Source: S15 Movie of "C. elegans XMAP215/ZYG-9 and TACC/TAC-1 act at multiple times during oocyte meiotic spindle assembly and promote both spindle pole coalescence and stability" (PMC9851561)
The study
The authors use fast-acting temperature-sensitive alleles of zyg-9 and tac-1, which encode partner proteins that regulate microtubules, and change the temperature during live imaging to ask when the proteins are needed as oocytes, which lack centrosomes, build the meiotic spindle.

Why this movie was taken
It shows one tac-1(or455ts) oocyte in meiosis I, filmed inside an immobilised whole worm, kept at 15°C (permissive) and then shifted to 26°C (restrictive) at the multipolar stage, before a bipolar spindle forms. GFP::ASPM-1 (cyan in the frames) marks spindle poles; mCherry::H2B (magenta) marks chromosomes. An orange sphere in the corner is a label for the upshift, not part of the cell. Single-panel Imaris view of spinning disk confocal stacks (20 µm deep, 1 µm steps), one every 10 s, from nuclear envelope breakdown to the onset of spindle shortening; 88 frames, played at 5 frames per second. Scale bar 1 µm. No clock is printed.

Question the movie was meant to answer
How does the pole marker behave around the chromosomes over time, before and after the temperature upshift?

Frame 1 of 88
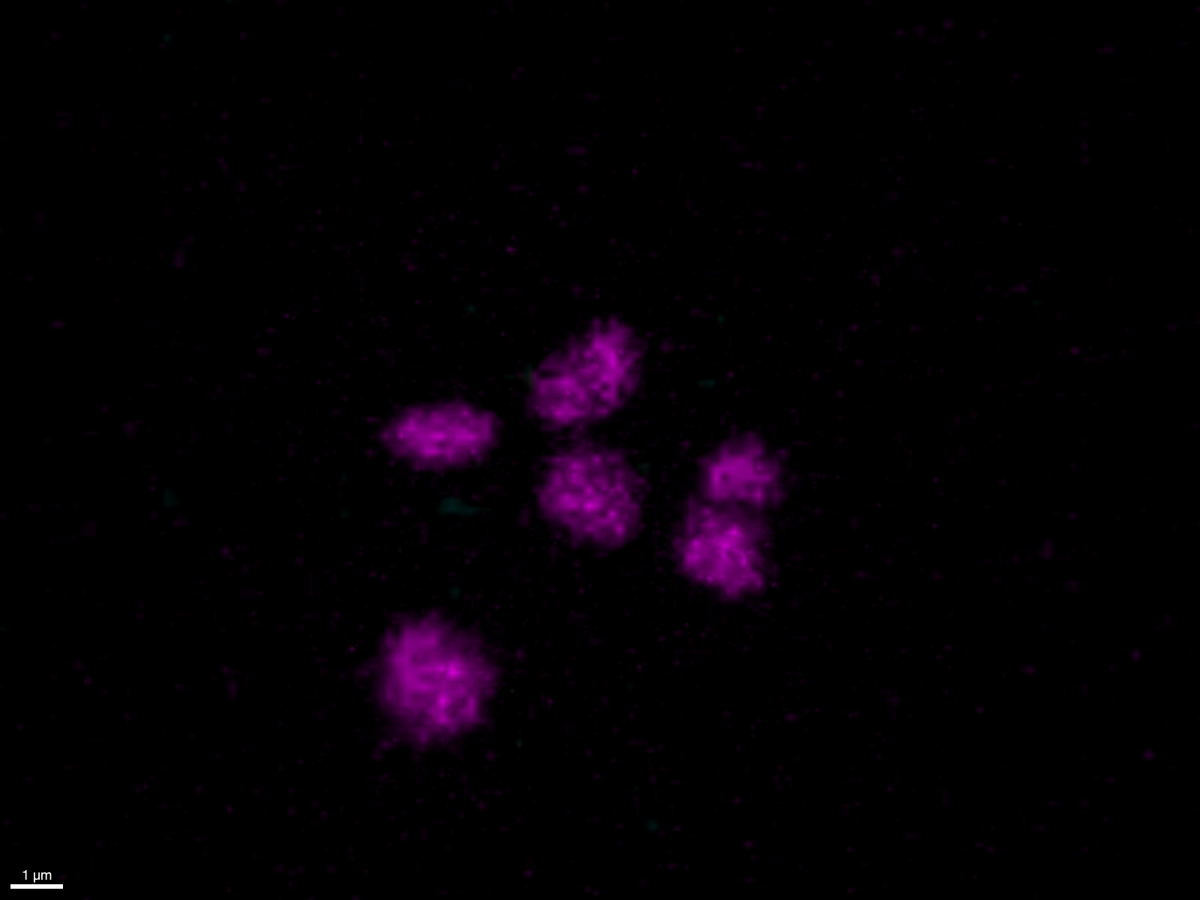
The oocyte is at the start of meiosis I, with its chromosomes condensed and no spindle yet visible. A C. elegans oocyte carries six bivalents, each a pair of homologous chromosomes held together by a crossover. Here mCherry::H2B marks compact bodies about 2 µm across, scattered over several micrometres as expected around nuclear envelope breakdown. I count six if the touching pair is two bivalents, although it could be one two-lobed bivalent.

With no centrosomes to define poles, the oocyte must organise them from microtubules. In earlier work, microtubules first form a cage beneath the disassembling envelope. ASPM-1, which binds near microtubule minus ends, then gathers into many small foci that coalesce into two poles. ZYG-9, an XMAP215-family microtubule regulator, and its partner TAC-1 influence this process. GFP::ASPM-1 is barely above background here, with only a few faint specks between the bivalents, so pole material has not yet concentrated around the chromosomes.

No upshift label is present, so the oocyte is still at 15°C, where the mutant TAC-1 should work adequately. The later shift to 26°C, after multiple foci form but before bipolarity, will test whether TAC-1 is still needed to turn those foci into two stable poles.

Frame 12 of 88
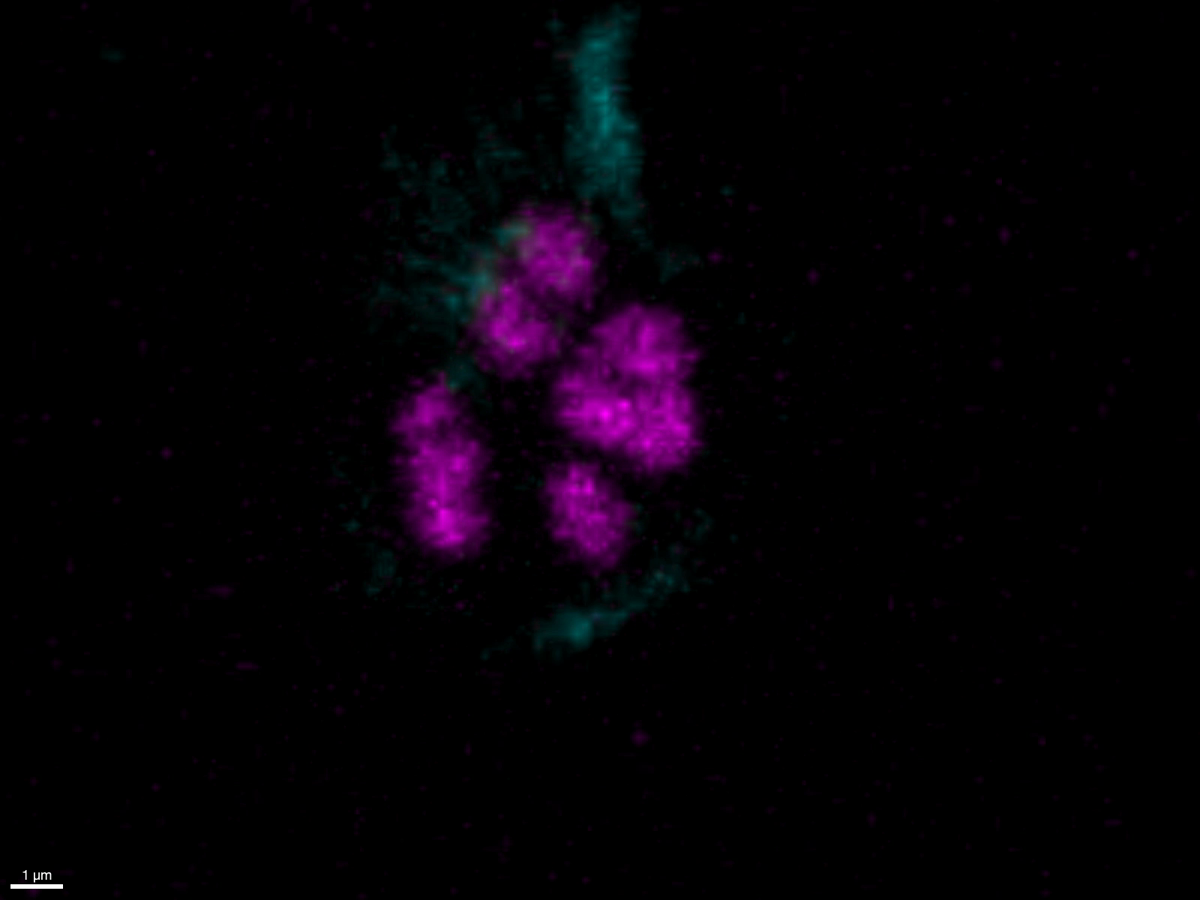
The oocyte has begun recruiting pole material, and it does so mainly around the outside of the bivalent group. GFP::ASPM-1 stays near background for about the first minute, then builds over the next 50 seconds into several separate patches: a dense bundle at least 4 µm long beyond the group, a fibrous patch against one bivalent, and a thin arc on the opposite side. In other oocytes ASPM-1 first lies along the whole length of the early cage bundles and only later concentrates at pole foci (PMC7328010), so these fibrous patches probably mark microtubules assembling and being bundled, not yet gathered minus ends. The arc's peripheral position fits part of the cage that forms under the nuclear envelope, though microtubules themselves are not labelled.

Meanwhile the bivalents draw closer together, most clearly the outlying one. The growing network may be pushing them inward, although a change in viewing angle could contribute. Their later arrangement supports the count of six.

The oocyte is still at 15°C, so this is early assembly before the challenge: diffuse, uneven pole material without two defined poles.

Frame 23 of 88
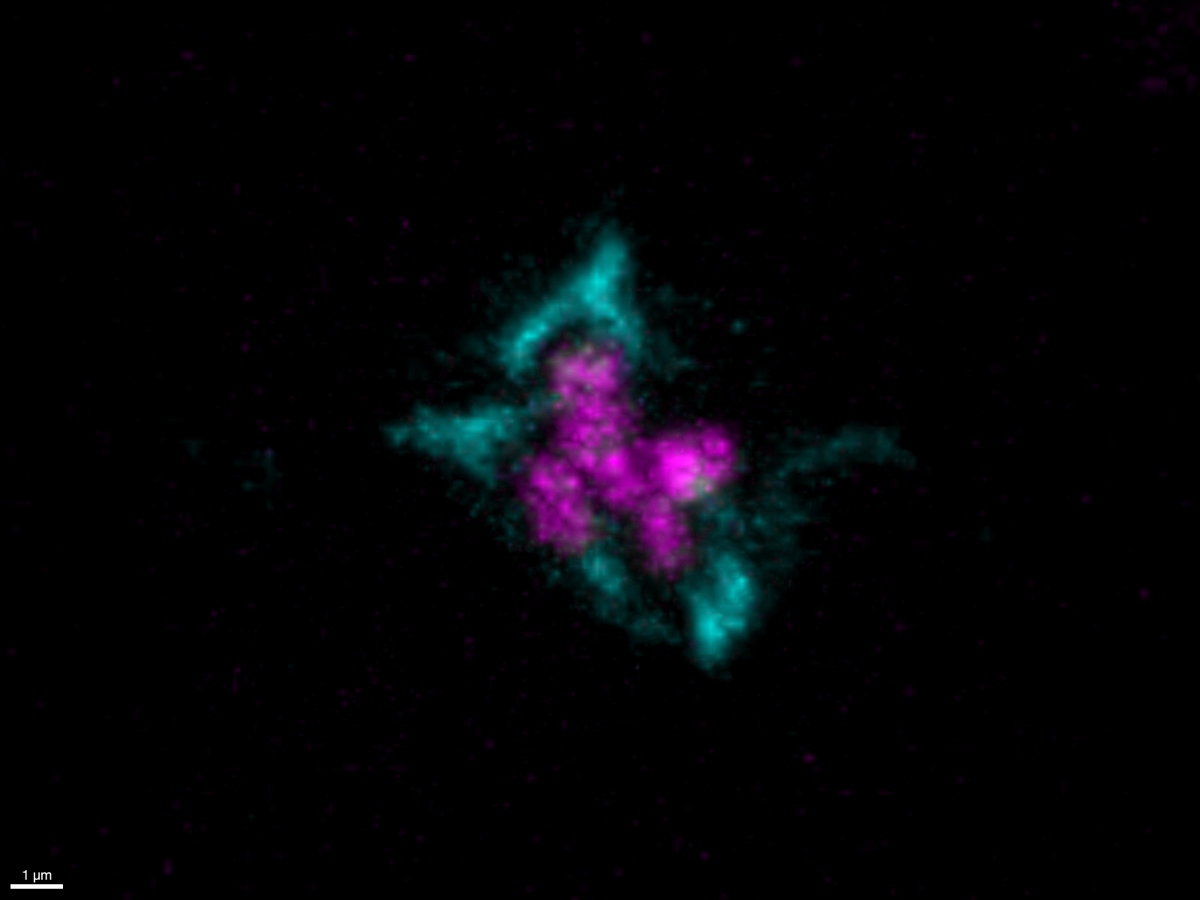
The oocyte has moved from a loose cage into a multipolar spindle, with pole material gathering at several sites while the bivalents are drawn together. GFP::ASPM-1 brightens and condenses: the long bundle shortens into a focus capping the nearest bivalent, and the opposite arc breaks into a bright focus and a weaker patch. With a pointed patch on the flank, that makes three or four competing sites. Microtubule motors and crosslinkers are probably gathering minus ends locally. Coalescence isn't steady, as the capping focus is most compact shortly before it spreads into a tent, and a faint strand still extends from the far side.

The bivalent group shrinks from about 7 to 5 µm long, the flanking bivalent joining first and the lone one last, as expected if the network pulls or pushes them inward. Two distant H2B bodies appear only briefly, possibly from worm movement during the stack.

There is still no upshift label, so the temperature shift did not cause this multipolarity. Control oocytes also pass through a multipolar stage before their foci coalesce (PMC7328010), so it is expected here, although the movie cannot show that the mutant TAC-1 is fully active at 15°C.

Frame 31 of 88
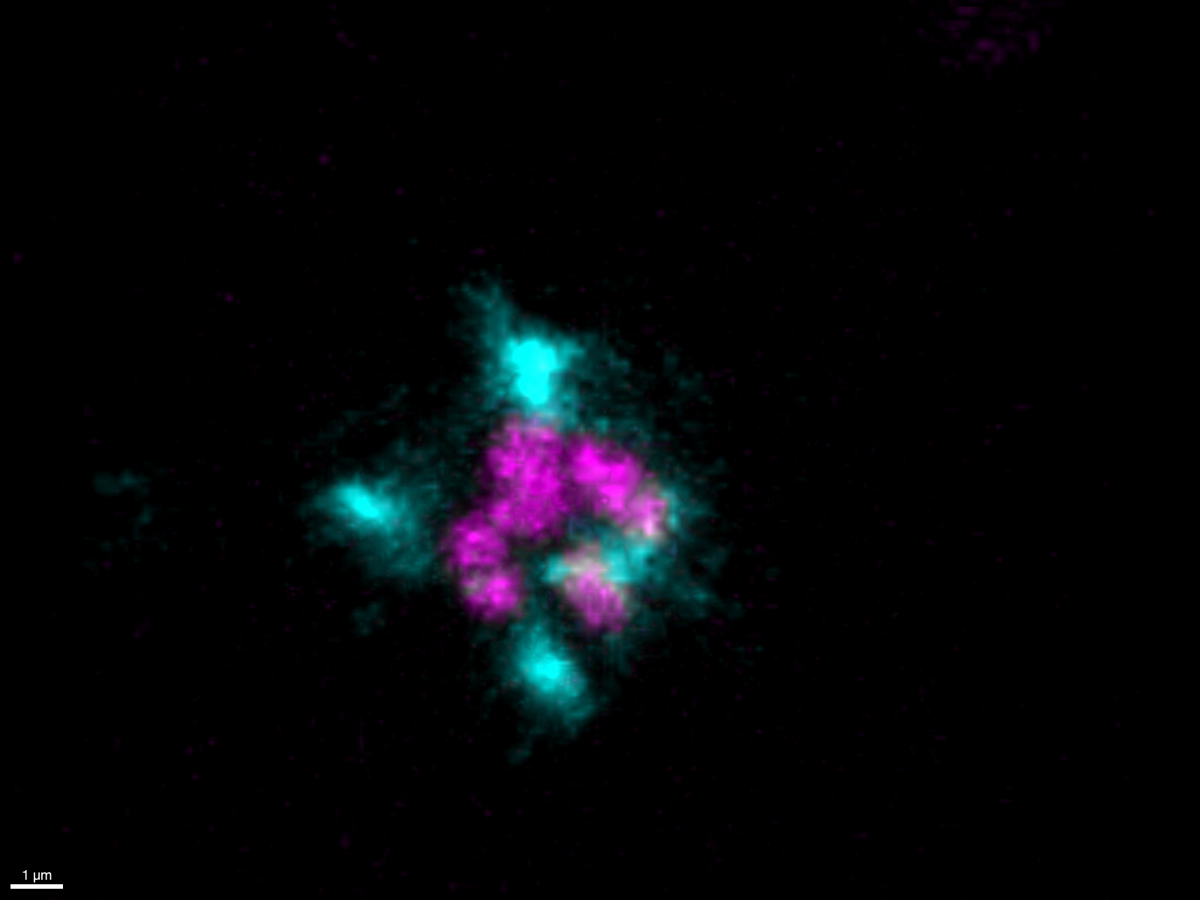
The oocyte is refining its many pole sites into fewer, tighter ones, though it has not become bipolar. Over about 80 seconds the GFP::ASPM-1 tent capping one bivalent collapses into the brightest focus, roughly 1 µm across, and the flank patch also tightens. Minus ends are probably being crosslinked and drawn together by motors.

The opposite side shows that an early lead is not decisive: the focus that was brighter there stretches into a thin strand, then shortens toward the bivalents, while its weaker neighbour condenses into a compact focus. The far-side strand also withdraws. Material may have passed between these sites, but the frames cannot trace it.

Two strong foci now face each other about 6 µm apart across the bivalents, but the flank focus and ASPM-1 among the bivalents persist. One bivalent separates slightly from the cluster, perhaps under uneven forces or seen from a changed angle. With no upshift label yet, this partial coalescence occurs at 15°C, so the mutant TAC-1 still permits it.

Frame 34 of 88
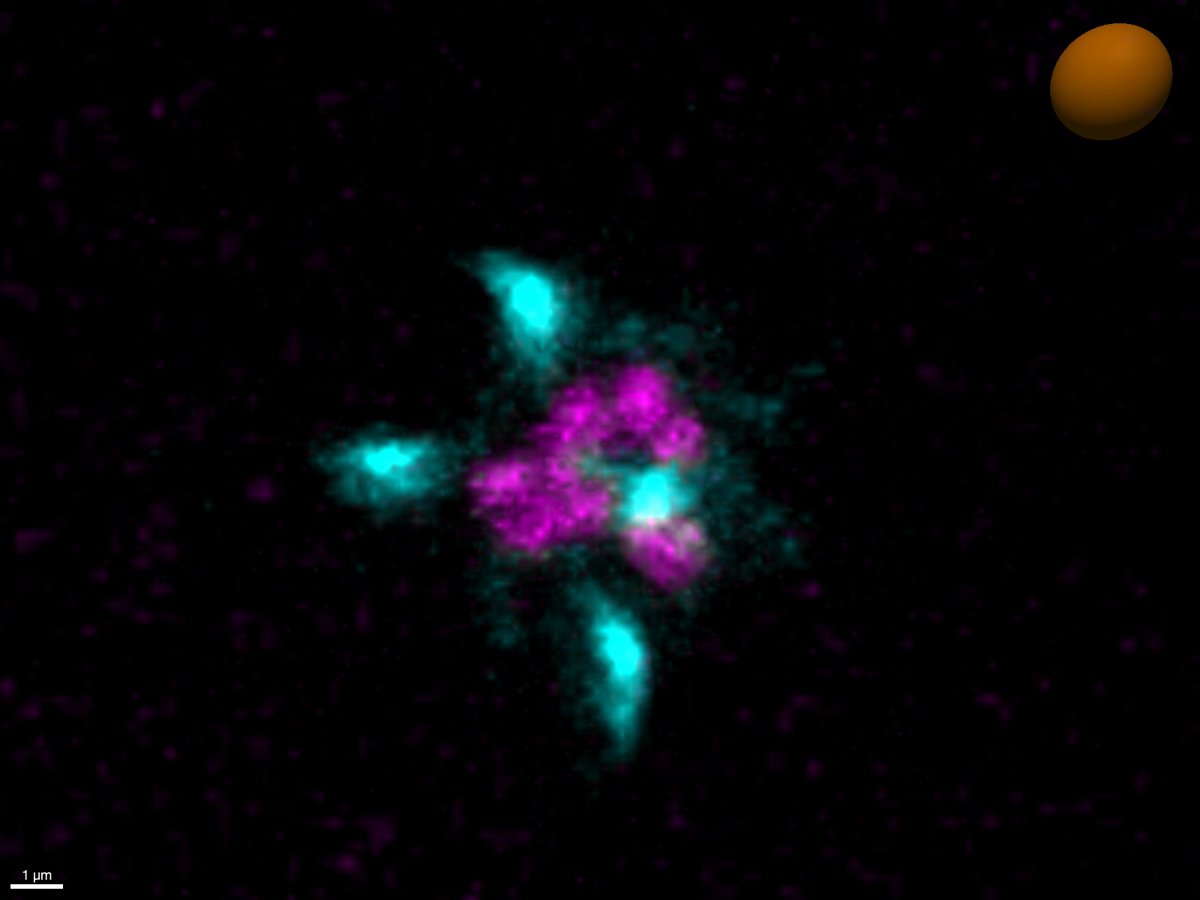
The oocyte has now been shifted to 26°C, and in these first 20 to 30 seconds its pole foci persist and sharpen instead of dispersing. The focus that capped a bivalent loosens into a forked shape, then tightens again and sits about 1 µm further from the chromosomes, while the opposite focus brightens and stretches outward. Their separation grows from about 6 to 7 µm, perhaps as microtubules between poles and bivalents lengthen or slide, though a tilt of the assembly could contribute.

The flank focus elongates briefly, then recompacts. The diffuse ASPM-1 among the bivalents condenses into a fourth bright focus beside one of them, possibly a pole lying above or below the group in this projection. The assembly therefore looks more clearly multipolar than the two-dominant-foci view suggested earlier. The bivalents shift within their cluster but stay together.

These alleles act quickly, but this is too soon to separate loss of TAC-1 from coalescence already under way. The upshift has at least not dissolved existing poles immediately.

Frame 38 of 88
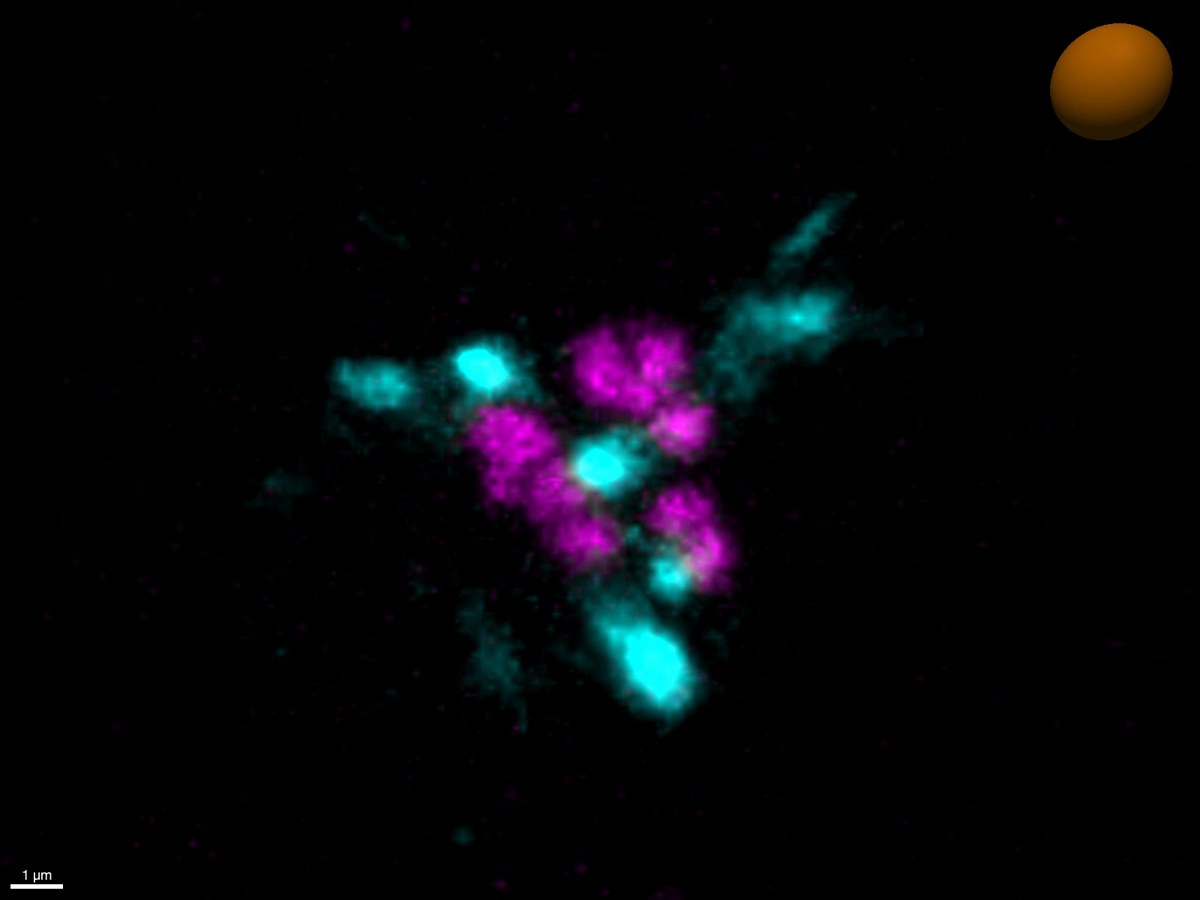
The oocyte is gaining pole sites about a minute after the upshift, and its chromosome group is opening up. Over 40 seconds, the two neighbouring outer foci draw from about 4 to 2 µm apart without fusing, so attraction between sites continues, although rotation of the assembly could exaggerate the approach. Meanwhile a small new GFP::ASPM-1 focus appears between the strongest outer pole and a nearby bivalent. On the far side, faint haze gives way to a broad patch that lengthens outward, with a separate rod beyond it. These probably reflect pole material collecting on newly assembled or rearranged microtubule bundles.

The inner focus dims briefly, then recovers, while gaps open between the bivalents around it. Several poles may be pulling or pushing the bivalents in different directions, though a changed angle could also reveal such gaps.

Reduced TAC-1 function may be allowing extra sites to form faster than they coalesce, but normal multipolar spindles also remodel, so persistence will be more telling.

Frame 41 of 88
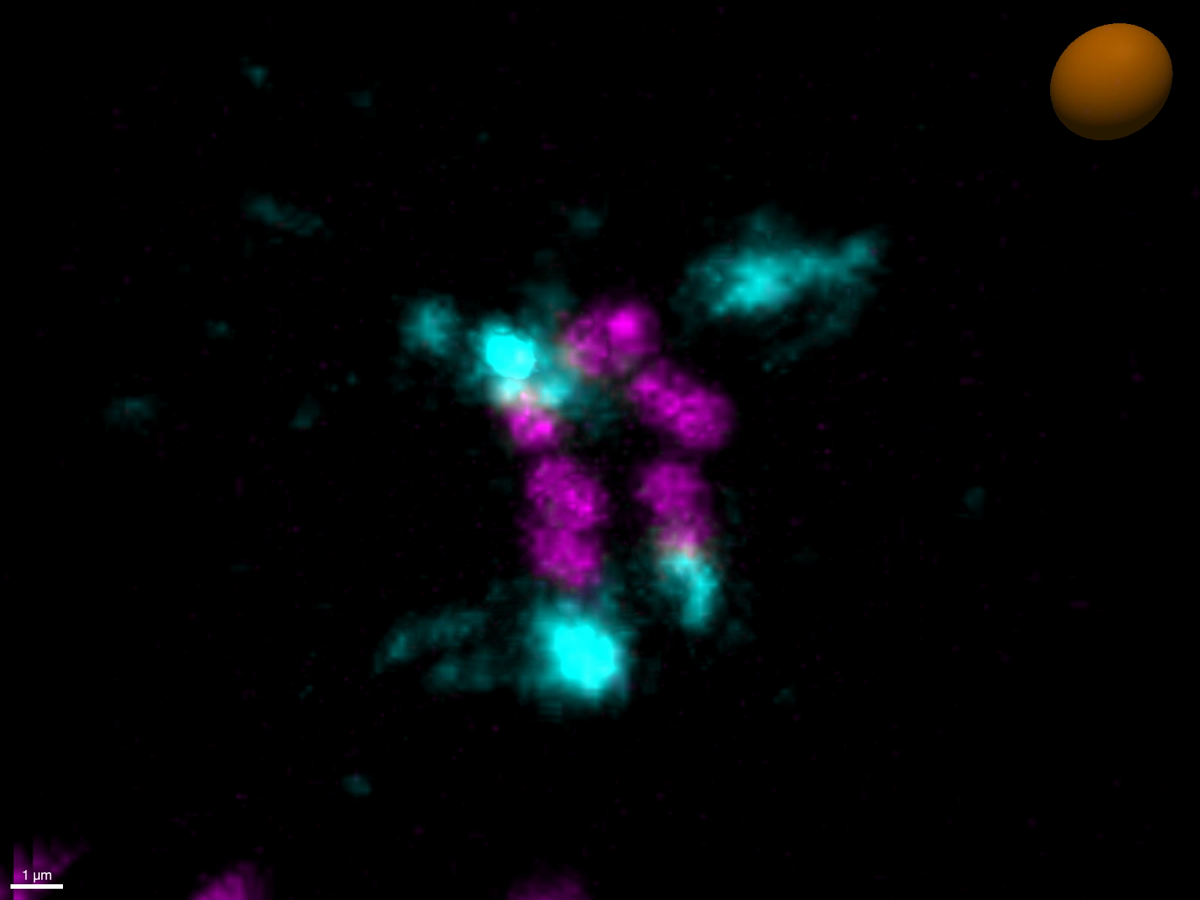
About 90 seconds after the upshift, the oocyte can still bring pole sites together, but coalescence on one side is offset by disorder elsewhere. The inner GFP::ASPM-1 focus leaves the middle of the bivalents, crosses one of them and closes on the stronger of the two neighbouring outer foci, the one that earlier capped a bivalent, from about 3 µm to 1 µm, until the two abut. The weaker outer neighbour, formerly the flank focus, also draws nearer and dims, perhaps giving up material. Motors probably pull these minus ends together, though overlap in depth could mimic fusion.

Meanwhile the small focus that appeared after the upshift persists and stretches outward from its bivalent. On the far side, the rod joins the patch to form a broad, ragged sheet about 3.5 µm long that has not tightened into a pole. The strongest pole stays compact, but faint strands now extend from its side.

With the inner focus gone, the bivalents form an open arch, probably held by several sites. Reduced TAC-1 function has therefore not blocked coalescence outright; any defect may lie in focusing or stabilising poles.

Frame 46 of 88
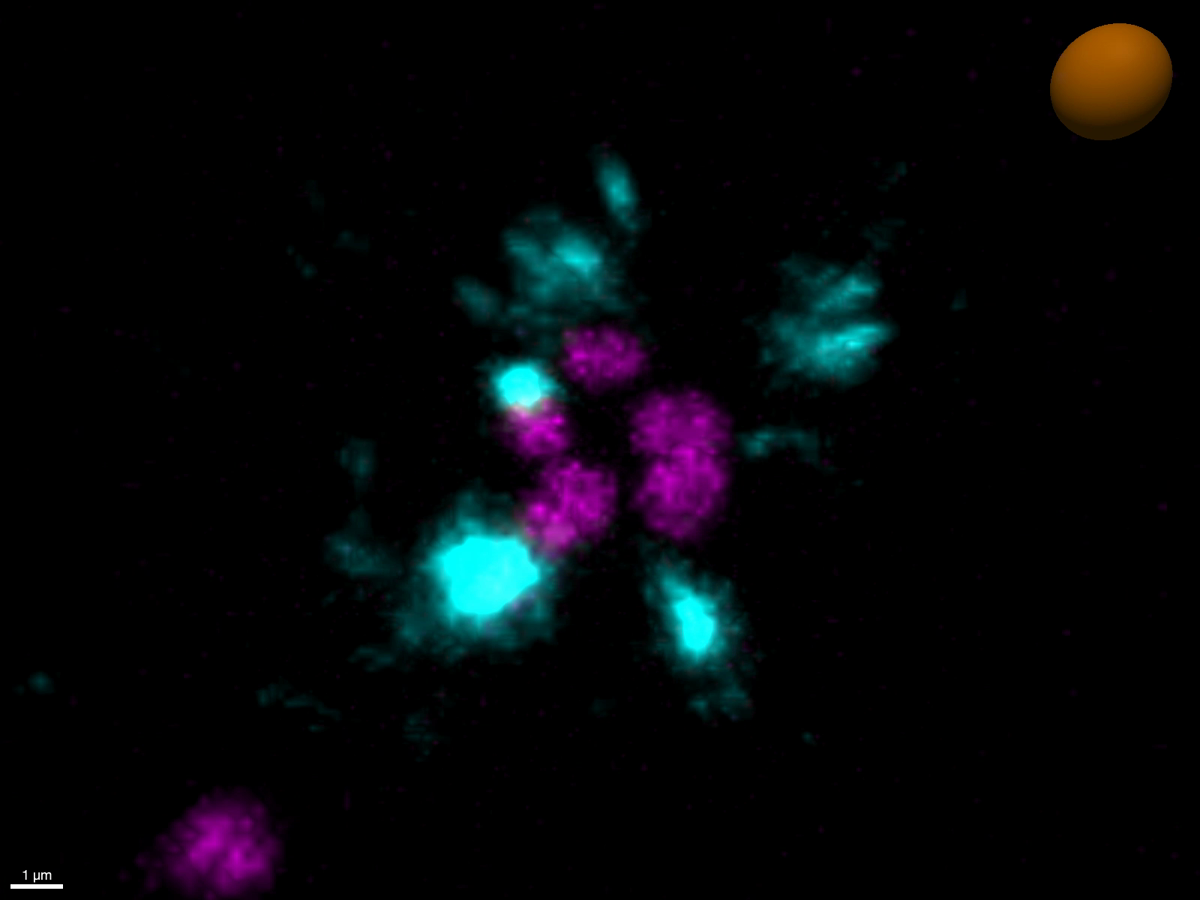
The oocyte fails to hold its recent gain: about 140 seconds after the upshift, the two sites that had come together part again. This corrects my reading of the last interval, where their contact looked like coalescence. One stays a compact GFP::ASPM-1 focus against its bivalent, while the other spreads, slides across the neighbouring bivalent and moves outward, ending as a dim patch over 2 µm away with a separate sliver beyond it. Crosslinking between them was probably too weak to resist outward sliding or growth of microtubules, though they may only have overlapped in depth.

The far-side sheet also gathers into a brighter focus, then frays into parallel streaks. Meanwhile the strongest pole enlarges, perhaps absorbing its side strands, and the small post-upshift focus matures into a bright pole. These two move from about 2.5 to 4 µm apart.

Focusing therefore continues locally, but at least five sites surround the bivalents, which remain in a ring-like group. Such reversals fit a role for TAC-1 in pole stability, although there is no control here.

